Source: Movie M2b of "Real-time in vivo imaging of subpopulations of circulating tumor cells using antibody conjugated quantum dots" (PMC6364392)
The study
The authors grow tumours from human pancreatic cancer cells (BxPC3 expressing red fluorescent protein, RFP) on the earlobes of nude mice, and use multiphoton microscopy in the living, anaesthetised animals to film tumour cells in blood vessels near the tumour.

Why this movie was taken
To follow cells carrying the surface marker CD24. Anti-CD24 quantum dots (Qdot 525, green) were injected through the tail vein. Red is the blood vessel, labelled with Evans blue; the tumour cells' RFP could also contribute to red, and the paper does not separate the two here. This is a single-panel enlarged view of one region at the edge of a vessel, from a wider recording (Movie M2a). The green line is a software track of the CD24-labelled cell, not fluorescence. Imaging was at 30 frames per second; the printed clock runs from 0 to about 3.3 s. Scale bar 20 µm.

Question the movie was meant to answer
How does a CD24-labelled cell at this site behave over a few seconds, and where is it relative to the vessel?

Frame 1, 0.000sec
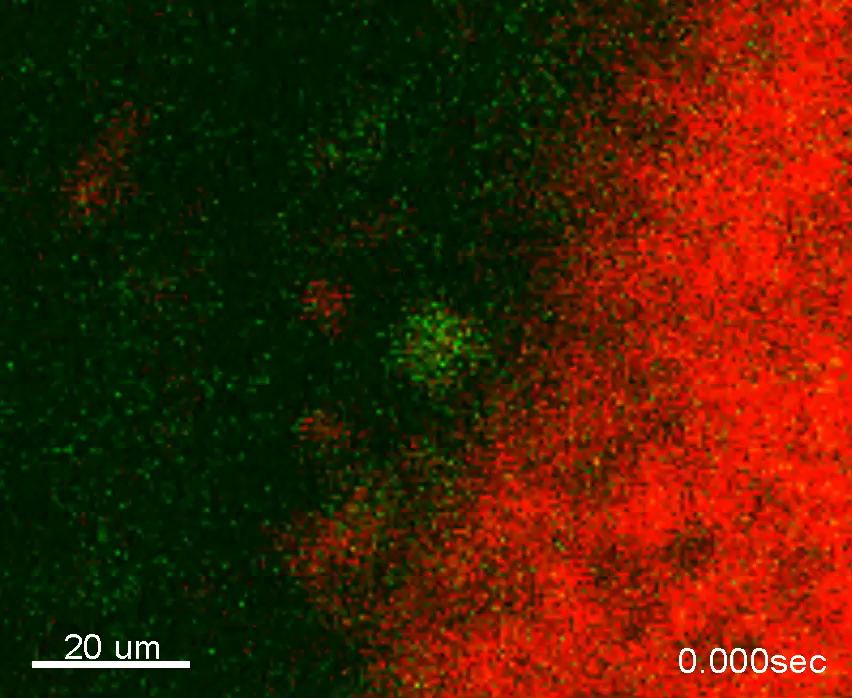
The system is a blood vessel beside a human pancreatic tumour in a living mouse's ear, together with a cell that carries CD24. Evans blue binds plasma albumin, so the strongest signal reports dyed plasma. Round darker patches, many about 5–6 µm across, mark places where something excludes the dye: passing blood cells, cells stuck to the wall, or structures lying over the vessel. One image cannot tell these apart. CD24 is a mucin-like protein held in the outer membrane by a lipid anchor; in other work it binds P-selectin, found on activated endothelium and platelets [PMC2377041], a contact that could let tumour cells roll along a vessel wall. The antibody-bound quantum dots mark cells displaying it, although sticking or uptake by host leukocytes could give a similar signal.

The next few seconds test whether this cell is carried by blood, rolls, crawls or stays put. Free flow would remove it within a few frames, whereas crawling would barely move it.

At the start, one rounded, labelled cell about 11 µm across lies just outside the bright plasma, separated from it by a dim gap. It could therefore be outside the vessel, or held against a wall that curves out of focus; one optical plane cannot decide. The plasma signal fades gradually at this margin, consistent with a sloping wall or leaked albumin. Fainter patches farther out may be small capillaries, leaked dye or RFP-expressing tumour cells.

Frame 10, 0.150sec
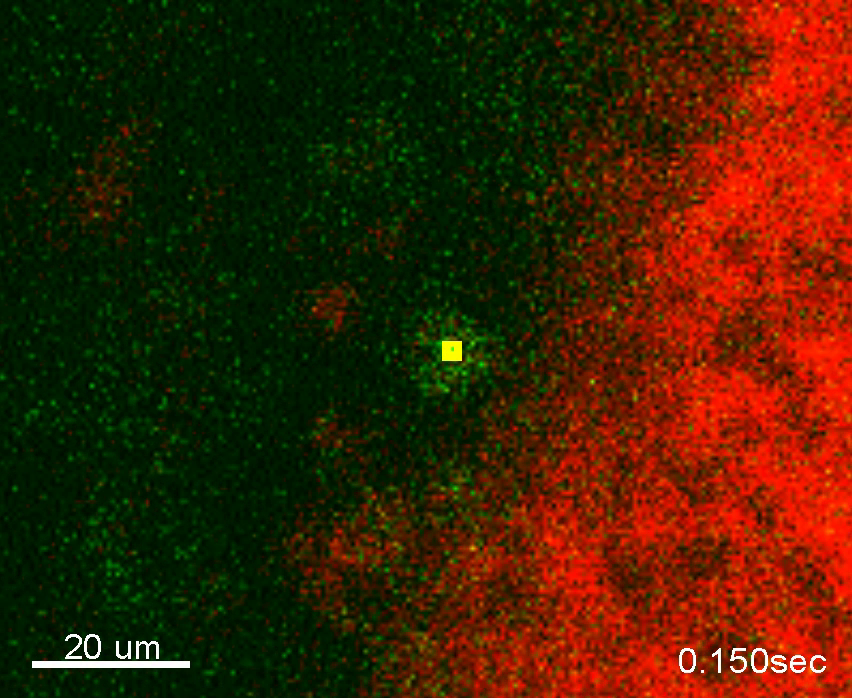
The CD24-labelled cell stays at the vessel margin, so it is not being carried at the speed of free flow. Inside the vessel, two kinds of pattern differ. Round dark patches in the Evans blue signal stay at the same sites, so they are probably cells stuck to the sloping wall, or wall and overlying structures, rather than cells in free flow. A finer mottling, a few micrometres in scale, changes from each image to the next, probably as blood moves through the optical plane too fast to follow at this frame rate.

The labelled cell shifts by about 2–3 µm toward the vessel, but the fainter structures beyond it shift about 1–2 µm in a similar direction. Much of the movement is therefore probably the whole ear tissue moving with pulse or breathing. The small remainder is within the uncertainty of locating such a grainy cell, so slow rolling is not yet excluded.

The cell, the outer patches and the plasma margin all dim together, which fits a slight focus change better than loss of CD24 or narrowing of the vessel.

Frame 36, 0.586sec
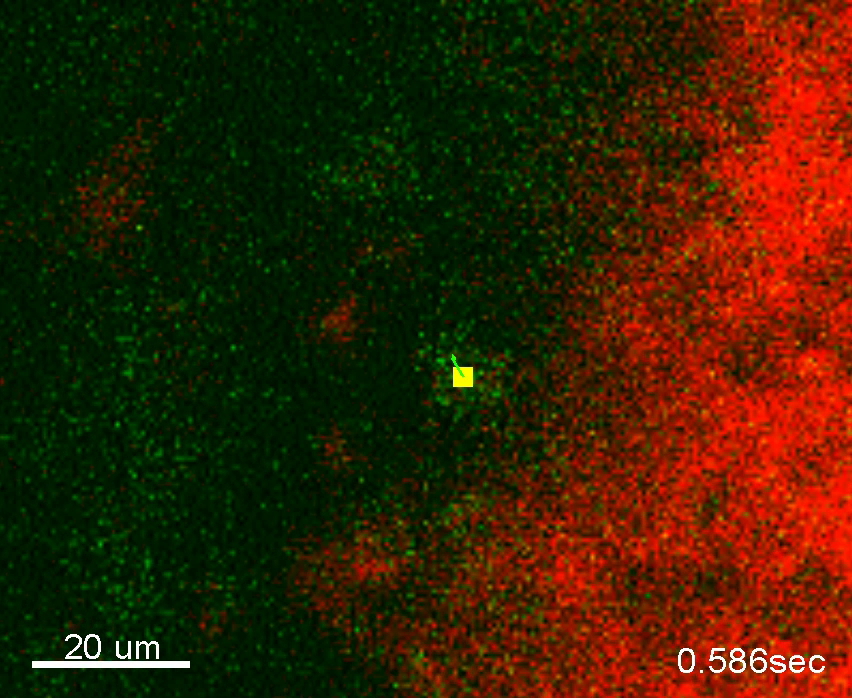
The CD24-labelled cell is probably held in place, either in the tissue outside the vessel or firmly against its wall, while the ear tissue moves and carries it along. It shifts about 3 µm over 0.44 s, but the small patches farther from the vessel shift about 2 µm the same way. That leaves only about 1 µm, close to the uncertainty of locating so grainy a cell. The software track also advances mainly in one step, then stalls, so it is not good evidence of rolling. In venules of the mouse ear lobe, neutrophils roll at about 57 µm per second [PMC7700516], which would give a displacement several times larger here, although very slow rolling or a pause remains possible.

Inside the vessel, many round dark patches, including one conspicuous pair, hold their places and drift only with the tissue. Blood cells in flow would be gone between images, so these are probably cells adhering to the sloping wall, perhaps leukocytes, although endothelial nuclei or structures overlying the vessel could look alike. Only the finer mottling of the plasma changes from image to image, as expected if blood is flowing beneath them.

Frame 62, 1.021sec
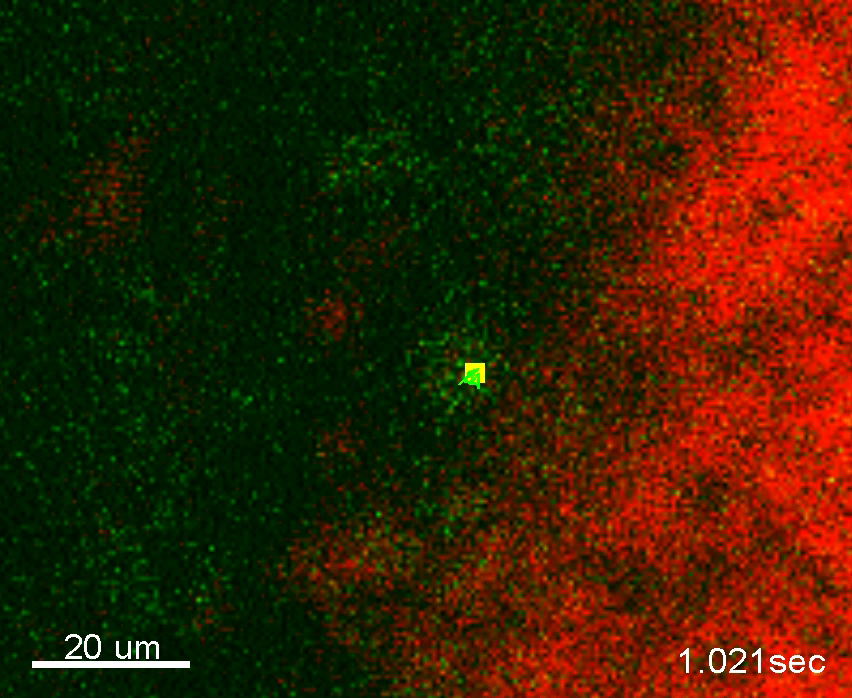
The CD24-labelled cell stays put at the vessel margin, supporting retention in the tissue or firm adhesion to the wall over steady rolling. Its glow ends about 1 µm from where it began 0.44 s earlier, and the patches farther from the vessel shift by a similar amount in roughly the same direction, back from the vessel. Pulse or breathing could move the ear tissue back and forth like this, whereas a rolling cell should progress along the wall. The software track wanders within a knot of about 2–3 µm, which fits uncertainty in finding the centre of a grainy signal.

Crawling at micrometres per minute would be invisible here, so the cell could still be migrating. The dim gap beside it remains, leaving inside or outside the vessel unresolved.

The round dark patches in the plasma, including the earlier pair, are still at their sites, strengthening the idea of cells held at the wall. Their contrast flickers in single images because the signal is noisy, but none travels. The finer mottling keeps changing, consistent with continuing blood flow.

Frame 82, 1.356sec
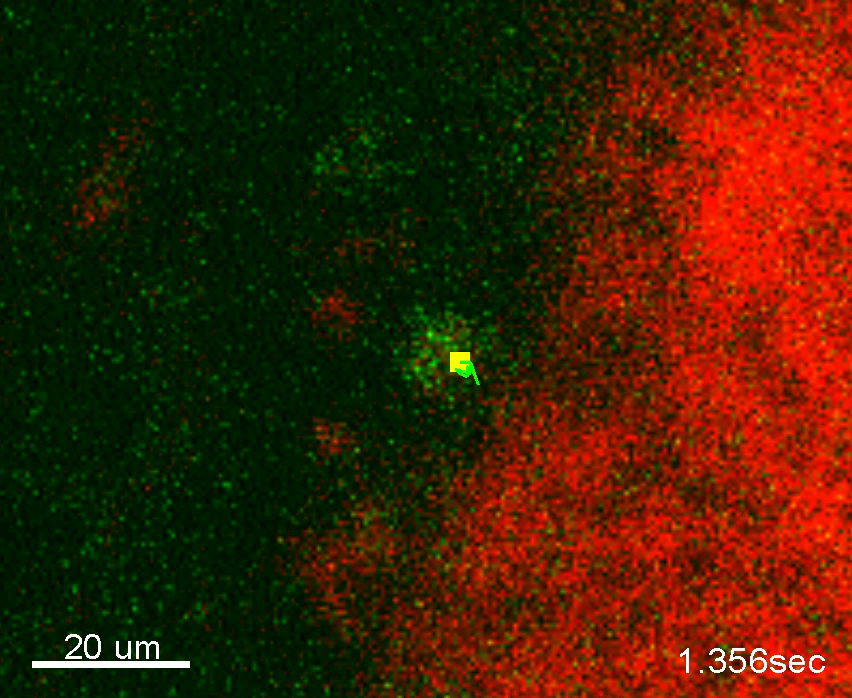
The CD24-labelled cell remains beside the vessel while blood keeps moving, and a brief return to sharper focus now favours a position outside the lumen. Between 1.306 and 1.356 s the cell's glow becomes brighter and more compact, and some small patches beyond it sharpen too, so the tissue probably moved back into the optical plane; the cell need not have gained CD24. A dim gap of several micrometres still separates it from most of the dyed plasma. A cell stuck to the inner wall should be bordered by plasma, although a wall sloping in depth could hide that contact.

The cell ends about 3–4 µm farther from the vessel, with only about 1 µm shared by nearby patches. Most of the excess comes in the last step of about 0.03 s, as focus changes, so a different slice through the cell or uneven tissue movement is likelier than migration. The track again knots without steady travel along the wall, further weakening rolling.

Weak signal in the Evans blue/RFP channel overlaps the cell. RFP would support tumour identity, but out-of-focus dye or quantum-dot light spilling into that channel could do the same. The round dark patches in the plasma stay at their sites, so they are not cells in free flow.

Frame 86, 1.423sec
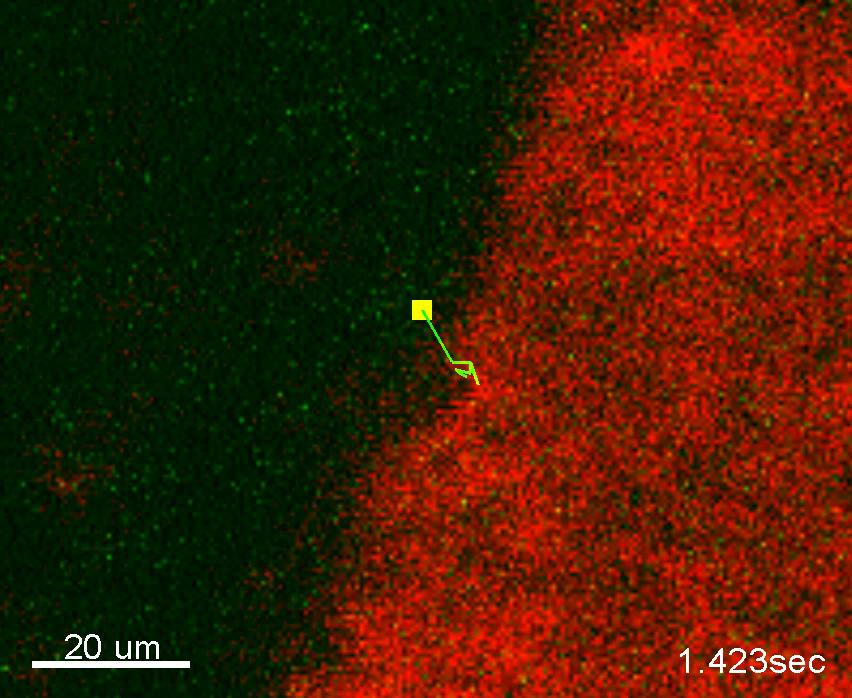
The tissue has probably lurched during a breath or small body movement, carrying the CD24-labelled cell out of the optical plane; I see no sign that it detached into the blood. By 1.390 s the cell has shifted 3–4 µm and is still visible. At 1.423 s its glow is gone, the small patches beyond the vessel fade or reappear elsewhere, and the plasma margin looks sharper and, beside the cell's site, lies about 15 µm farther out than at 1.356 s. A departing cell would not change all of these together, and neither quantum dots nor CD24 would normally be lost this fast.

The track's 8 µm jump ends where no labelled cell is visible, so it is not evidence of migration.

The nearest visible patch moves only about 6 µm, so sideways tissue shift explains less than half of the margin's advance. The vessel appears broader probably because a different section is in view rather than because it dilated, since arteriolar muscle usually relaxes over seconds. Plasma now fills much of the former gap, so a wall sloping in depth could explain that gap; this weakens my earlier case for a position outside the lumen.

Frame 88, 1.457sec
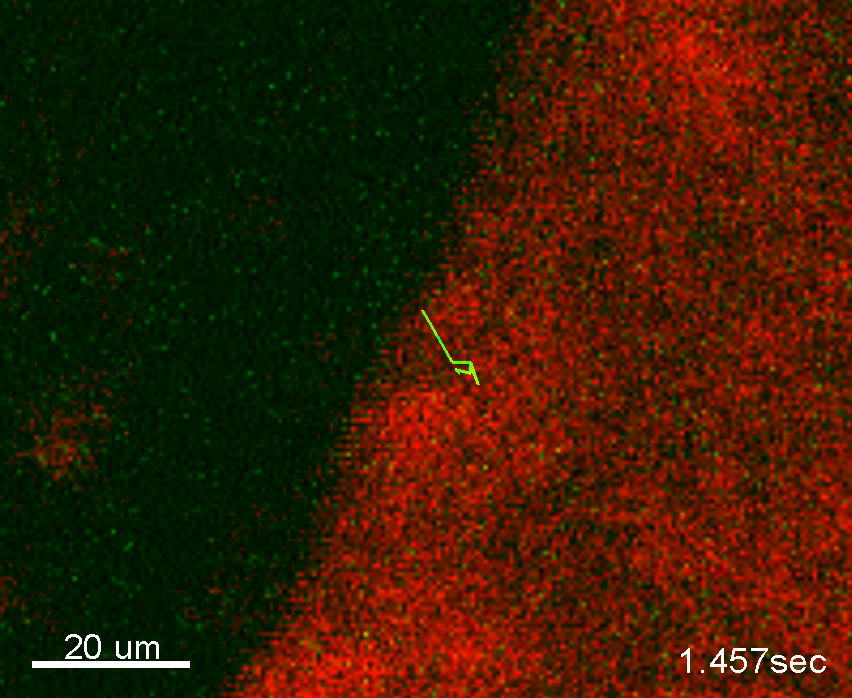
The ear tissue is probably still moving through the optical plane, so a new section of the vessel comes into view and the CD24-labelled cell stays hidden. Within about 0.03 s the plasma margin lies roughly 5 µm farther out beside the cell's site. The patch beyond the vessel shifts about 4 µm, mostly along the vessel, and brightens, while others fade. That sideways shift explains only part of the margin's advance; the rest suggests a section at another depth where the lumen reaches farther out. Dilation would be too fast.

Dyed plasma now covers the cell's last visible site, supporting a wall that slopes in depth, but this cannot tell whether the cell lay inside or outside it. No labelled cell appears in the lumen, though a fast-flowing one could be missed. The tracking marker has ended, so the remaining line shows only past positions.

Plasma signal drops in much of the lumen, and the round dark patches that had kept their places are no longer distinct. That fits objects on or near the sloping wall, left behind as the plane cuts into open lumen, although the weaker signal also makes them harder to see.

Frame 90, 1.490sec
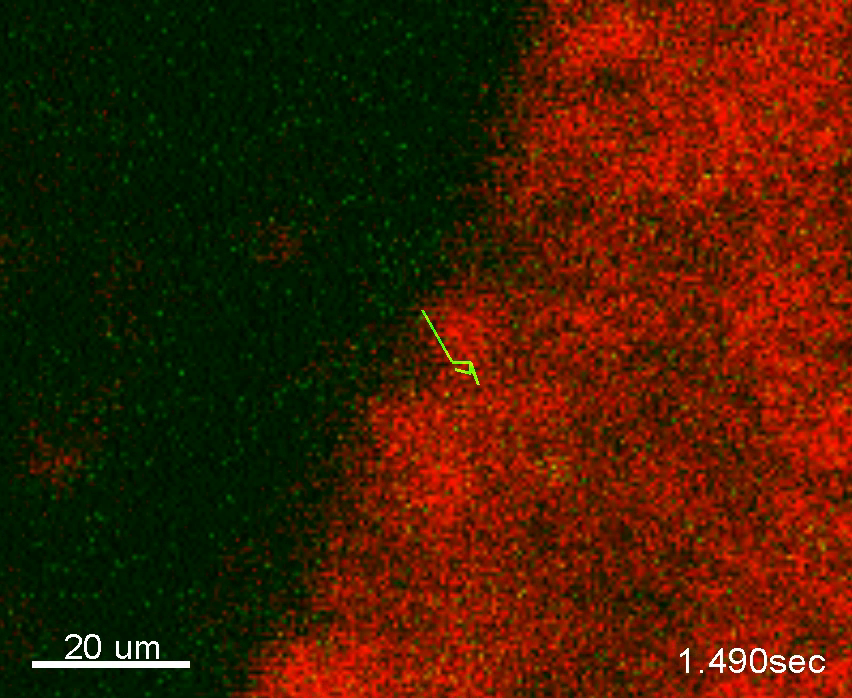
The ear tissue is probably starting to move back, bringing yet another section of the vessel into the optical plane. Over about 0.03 s the plasma margin withdraws by roughly 2–3 µm along much of its length and becomes more uneven. The patch farther out shifts about 2 µm, mostly along the vessel, while another becomes visible nearer the wall. A vessel would not constrict this fast, and constriction would not bring a separate patch into view.

Evans blue signal rises across much of the lumen, in a new pattern of bright and dark regions. Better focus and moving blood cells could both contribute.

The CD24-labelled cell has not clearly returned. A faint quantum-dot haze lies just outside the plasma margin, several micrometres beyond the end of the track, and could be its out-of-focus glow, but it barely exceeds background. A tiny labelled spot in the lumen is much smaller than the cell; it could be a quantum-dot cluster, labelled debris or noise, so it does not show detachment into the blood.

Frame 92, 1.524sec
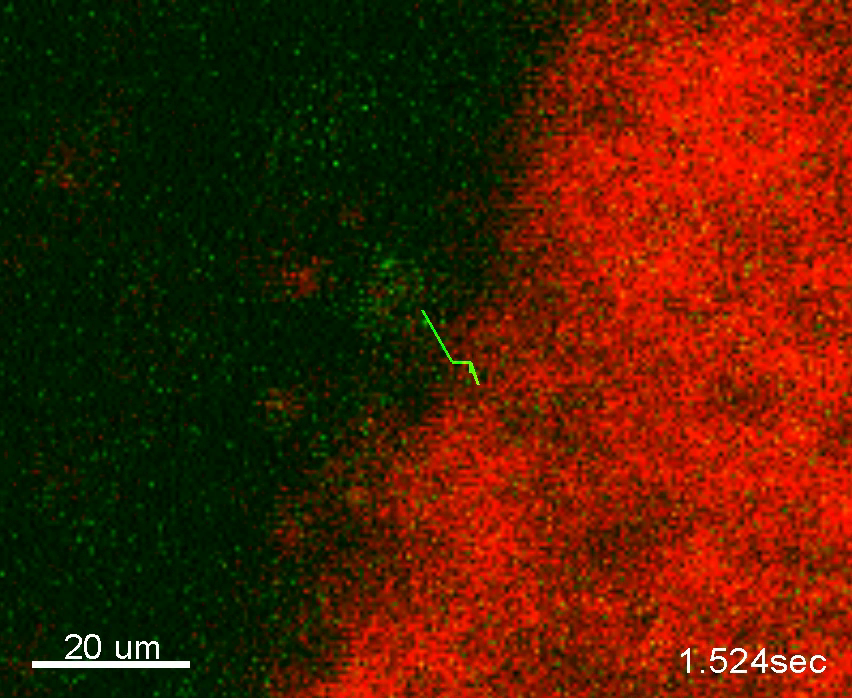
The ear tissue is probably still returning through the optical plane, bringing the CD24-labelled cell back into partial view rather than a new cell arriving. A grainy quantum-dot patch roughly 8 µm across now stands above background just outside the plasma margin, close to the faint haze seen 0.03 s ago, which supports reading that haze as the cell out of focus. It is still dimmer and more diffuse than before the lurch, so its identity is likely rather than certain.

Over the same interval the plasma margin withdraws by about 5 µm, and several small patches beyond the vessel appear or sharpen together, fitting tissue movement better than constriction. The dim gap between cell and plasma has reopened, so the cell again looks outside the lumen, although a sloping wall could still hide contact.

Evans blue signal strengthens across much of the lumen, probably through better focus plus shifting blood cells. The tiny labelled spot there is gone, so it was noise or something passing, not evidence of detachment.

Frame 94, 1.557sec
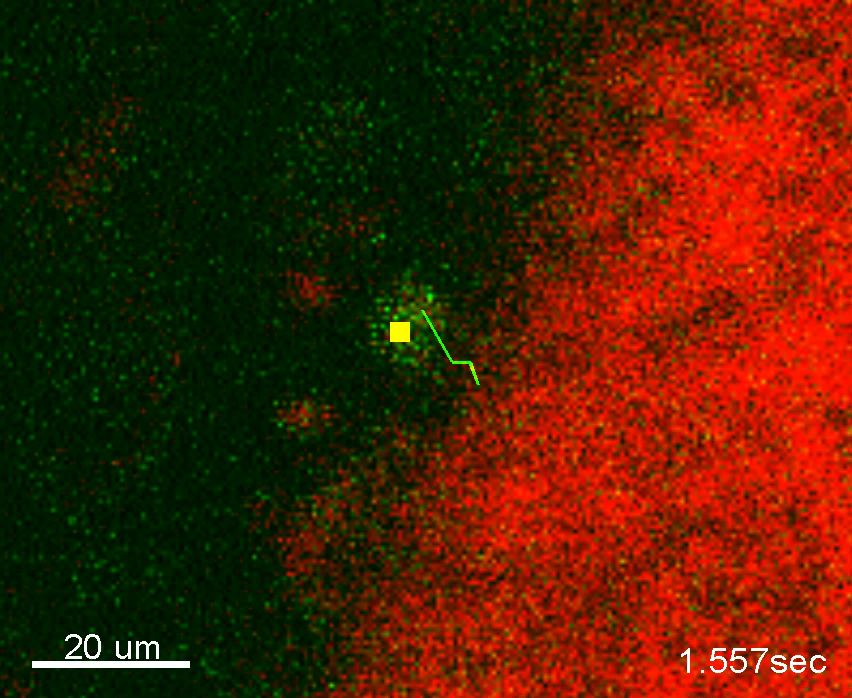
The CD24-labelled cell is back in the optical plane beside the vessel, so the lurch hid it rather than releasing it into the blood. Over about 0.03 s its quantum-dot signal brightens into a rounded patch roughly 10–11 µm across, close to its original size, which makes it very probably the same cell. It moves about 4 µm toward its pre-lurch site, while neighbouring patches shift 1.5–3 µm in a similar direction, so returning tissue probably carries it; the remainder may reflect its blurred outline before. It is still several micrometres short of that site. The restored tracking marker reports re-detection, not migration.

The plasma margin withdraws by about another 4–5 µm, leaving a dim gap beside the cell. This again favours a position outside the lumen, though a sloping wall could hide contact. Weak signal in the Evans blue/RFP channel overlaps the cell across that gap, which modestly favours RFP, but stray dye remains possible.

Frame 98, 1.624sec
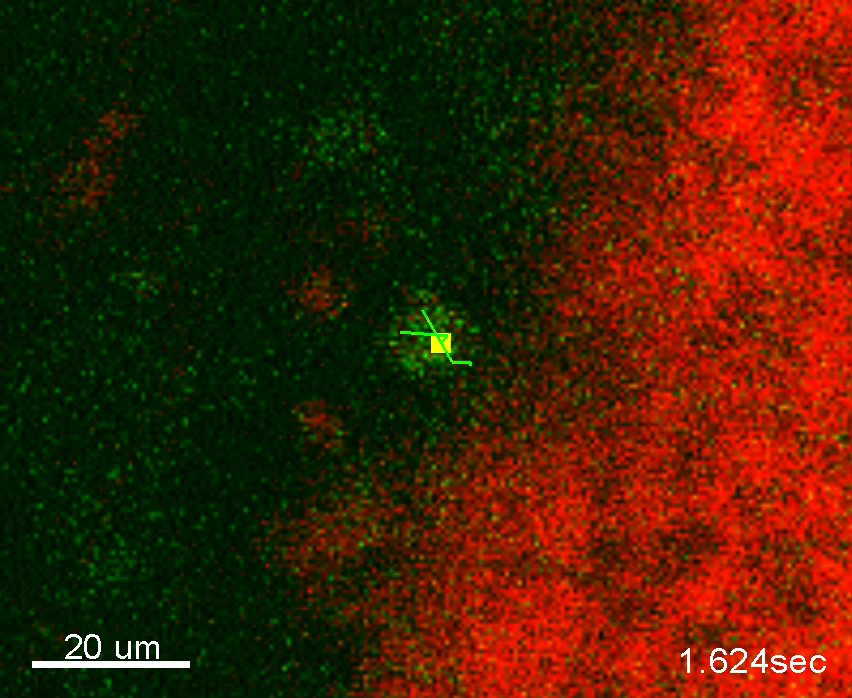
The ear tissue is still settling after its lurch and carries the CD24-labelled cell with it, so the cell is behaving as part of the tissue or as firmly attached to it. Over 0.07 s the cell shifts about 3 µm toward the vessel and the two nearest patches about 1–2 µm, leaving no clear movement of its own beyond localisation error. The cell now lies within about 4 µm of its last tracked point before it vanished. The marker's 5 µm step mostly reflects re-centring on a grainy glow.

The plasma margin withdraws several more micrometres, widening the dim gap. The cell's weak Evans blue/RFP signal persists across that wider gap and is stronger than at the same distance from the vessel elsewhere along it. That makes stray plasma glow less likely and leaves RFP, dye taken up by the cell, or quantum-dot light spilling into that channel.

About 28 µm away, a faint quantum-dot patch becomes clearer and shifts roughly with the tissue. It could be a second CD24-bearing cell, a host cell that took up dots, or autofluorescence. If it is labelled, antibody has probably leaked out of the vessel, which would fit a tissue position for the tracked cell too.

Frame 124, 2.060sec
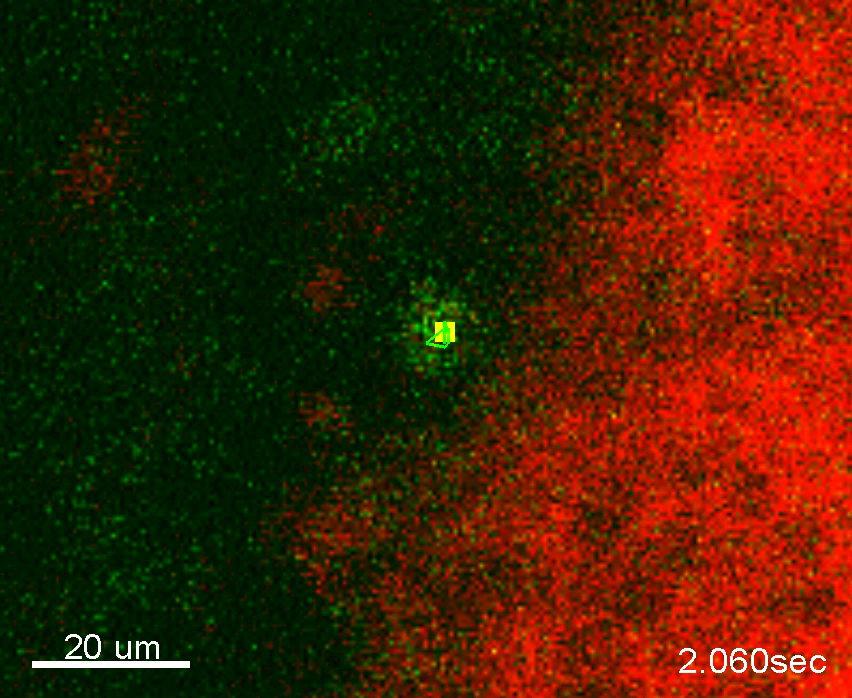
A dark, unlabelled cell is rolling along the vessel wall, while the CD24-labelled cell settles with the ear tissue and stays where it was. A round dark patch in the Evans blue signal moves about 13 µm along the vessel in 0.4 s, roughly 30 µm per second. That matches the order of leukocyte rolling in mouse ear venules, about 57 µm per second [PMC7700516], and is far too fast for crawling. It is probably a leukocyte tethering to endothelium, though nothing labels it as one. Most other dark patches keep their places, as firmly adherent cells would.

This gives a direct comparison for the labelled cell. Over the same 0.44 s its glow shifts only about 1 µm, while nearby patches move about 0.5–2 µm in broadly the same direction, so it is not rolling as its neighbour does. The track contracts to a knot of about 2–3 µm, within the uncertainty of locating a grainy signal. Crawling would still be too slow to see.

The cell is sheltered from flow, by the wall or by firm adhesion. The dim gap persists, favouring a position outside the lumen without proving it. The fainter quantum-dot patch also persists and moves with the tissue, so it is probably a real structure, though not necessarily a CD24-bearing cell.

